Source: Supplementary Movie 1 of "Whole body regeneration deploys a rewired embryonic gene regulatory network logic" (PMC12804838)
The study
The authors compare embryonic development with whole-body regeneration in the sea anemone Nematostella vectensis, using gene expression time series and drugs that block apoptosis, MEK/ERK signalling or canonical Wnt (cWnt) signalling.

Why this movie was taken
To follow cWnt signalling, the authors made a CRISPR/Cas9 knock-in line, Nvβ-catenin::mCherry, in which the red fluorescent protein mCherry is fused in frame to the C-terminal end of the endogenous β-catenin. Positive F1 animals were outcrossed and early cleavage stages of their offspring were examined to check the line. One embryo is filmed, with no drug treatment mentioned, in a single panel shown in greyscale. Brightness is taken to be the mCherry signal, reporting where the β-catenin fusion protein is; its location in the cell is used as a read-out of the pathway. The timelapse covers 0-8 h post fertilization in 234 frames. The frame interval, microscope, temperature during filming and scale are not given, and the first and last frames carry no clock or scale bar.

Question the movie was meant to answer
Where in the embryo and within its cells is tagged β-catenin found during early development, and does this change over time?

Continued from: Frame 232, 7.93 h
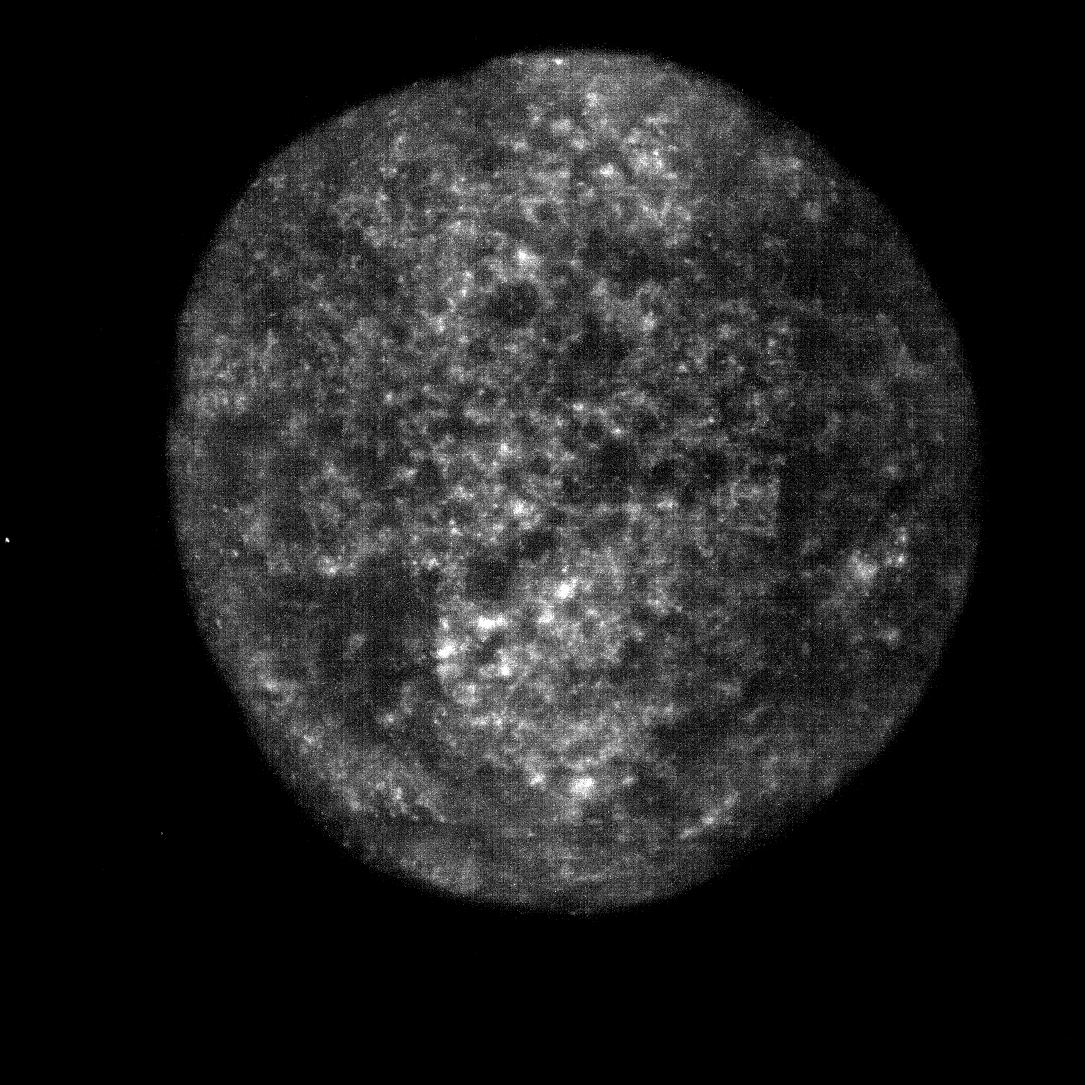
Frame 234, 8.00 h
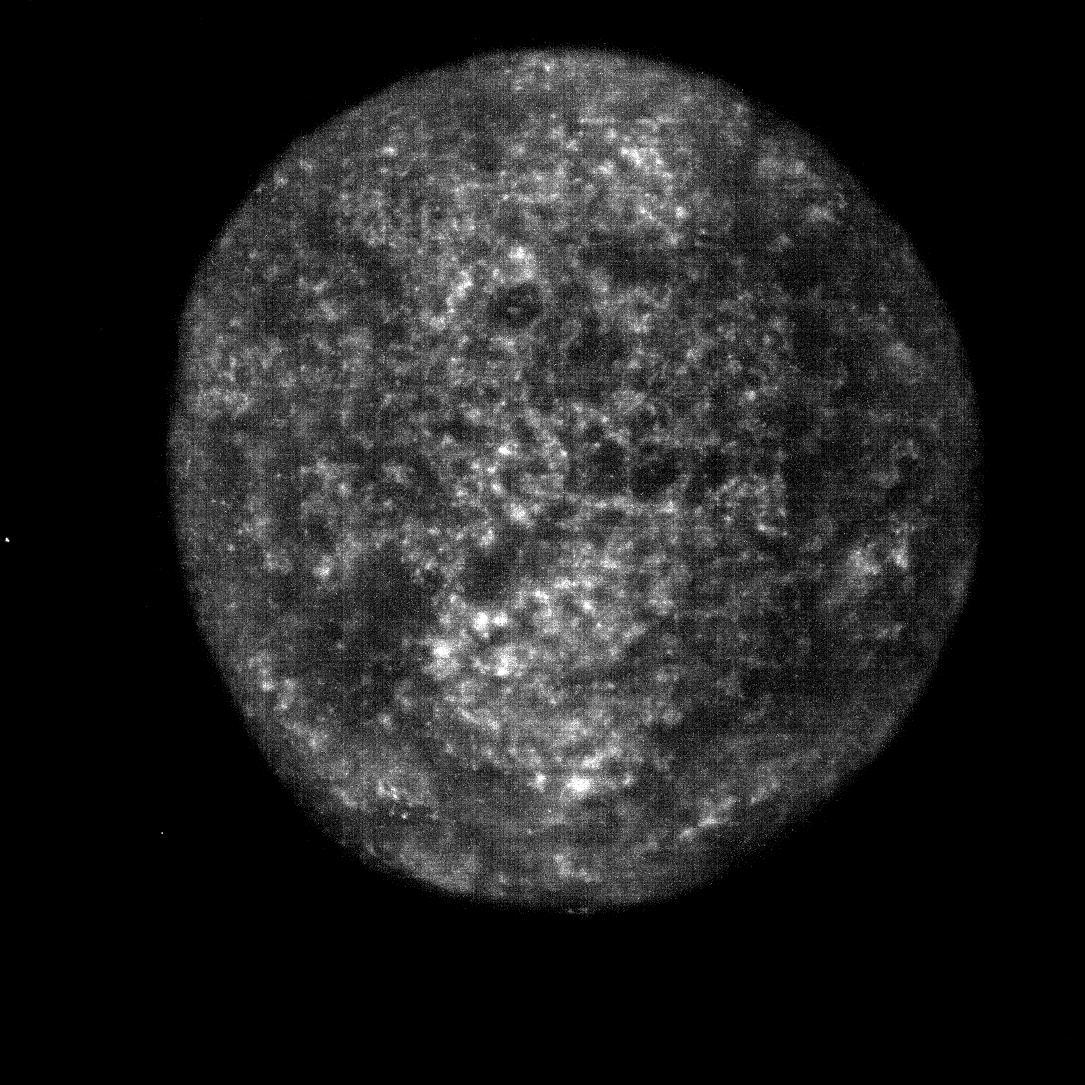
The embryo changes little in these last four minutes: β-catenin stays in the mesh, probably at contacts between small epithelial cells, and no nuclear wave returns.

Near the centre, a blurred dark patch resolves by 8.00 h into a short row of round dark spaces separated by thin lines of signal. If those lines are contacts, the spaces are more likely whole rounded cells than nuclei, which modestly supports mitosis, although a slight focus shift could also sharpen them, and the straight line just beneath the row may be a compositing seam. A neighbouring dark space now holds a faint central spot, too briefly seen to identify.

The shallow indentation on the upper flank smooths out, continuing the gradual rounding of the outline, while the dark bands inside the lower margin persist. That flank is therefore probably relaxing.

The movie thus ends without resolvable nuclear β-catenin. It cannot tell whether cWnt activity had fallen, become restricted to one side, or lay out of view.

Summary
In this *Nematostella* embryo, β-catenin moves between cell contacts, where it links cadherins to actin, and probable nuclei, where with TCF it could carry cWnt signal. The undivided embryo held diffuse, saturated signal at 0 h. A cortical dimple formed and relaxed by 0.41 h, probably an abortive furrow, since one of the first real furrows opened at the same site. Several blastomeres then formed almost together at 0.55-0.65 h. As they flattened together, contacts loaded β-catenin by 0.82 h. Contacts then thinned and rebuilt with successive divisions about 0.4-0.5 h apart, cells rounding visibly before each from 1.34 h; one incompletely separated pair apparently rejoined. Probable nuclei appeared faintly at 2.06 h and clearly at 2.47-2.58 h, on both flanks, and were lost by 2.68 h as cells rounded. They returned in later interphases across nearly the whole visible face, with one flank slightly ahead from 2.61 h and a wider lag from 3.81 h. A last, one-sided wave faded by 5.36 h. From 5.87 to 8.00 h the signal formed an irregular mesh, probably contacts between small epithelial cells, with no resolvable nuclei.

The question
The movie answers this partly. Tagged β-catenin is first diffuse in the cytoplasm (0.00 h), then at contacts (clearest at 0.82 h), then also in probable interphase nuclei (2.58, 3.12, 3.64 and 4.33 h), which disappear as cells round (2.68, 3.30 h). So its location does change, repeatedly. Nuclear signal on both flanks shows no one-sided pattern on the visible face until the last wave. Endogenous tagging elsewhere found nuclear β-catenin over about two thirds of the embryo, on the future aboral side (PMC11903683); this face could lie within such a domain, but the hidden side and unknown animal pole leave regional bias unresolved. The late absence of nuclei (5.87-8.00 h) could be real loss, as reported there, or poor visibility. Without a nuclear marker, untagged control or transcriptional reporter, cWnt activity is not demonstrated.

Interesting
1. Nuclear β-catenin cycles with division. Widespread loading may reflect general import after envelope reassembly, but nucleus-negative dividing cells reported elsewhere (PMC11903683) favour regulated stability. I am fairly confident of the cycling, less of its cause. Co-imaging histone and mCherry-NLS controls over the whole embryo, with and without cWnt inhibition, would test this.

2. Nuclear waves stop after about 5.36 h, and the last is seen on one side only. Import or stability may change near the rise in zygotic transcription, placed mainly at 7-12 h in other work (PMC3680055), but shrinking nuclei, depth or bleaching could hide them; confidence is low. Fixed, whole-embryo β-catenin and DNA staining every 30 minutes, plus transcription inhibition, would help separate these.

3. Contacts weaken before the second cleavage (0.86 h) and reload after division, as if adhesion were relaxed for mitosis, and one contact seems to be undone altogether (1.44-2.03 h). The redistribution is fairly convincing; actual weakening is inferred, since tilted membranes would look similar. Imaging cadherin with a neutral membrane marker in 3D, then arresting the cell cycle, would test whether the cycle drives it.

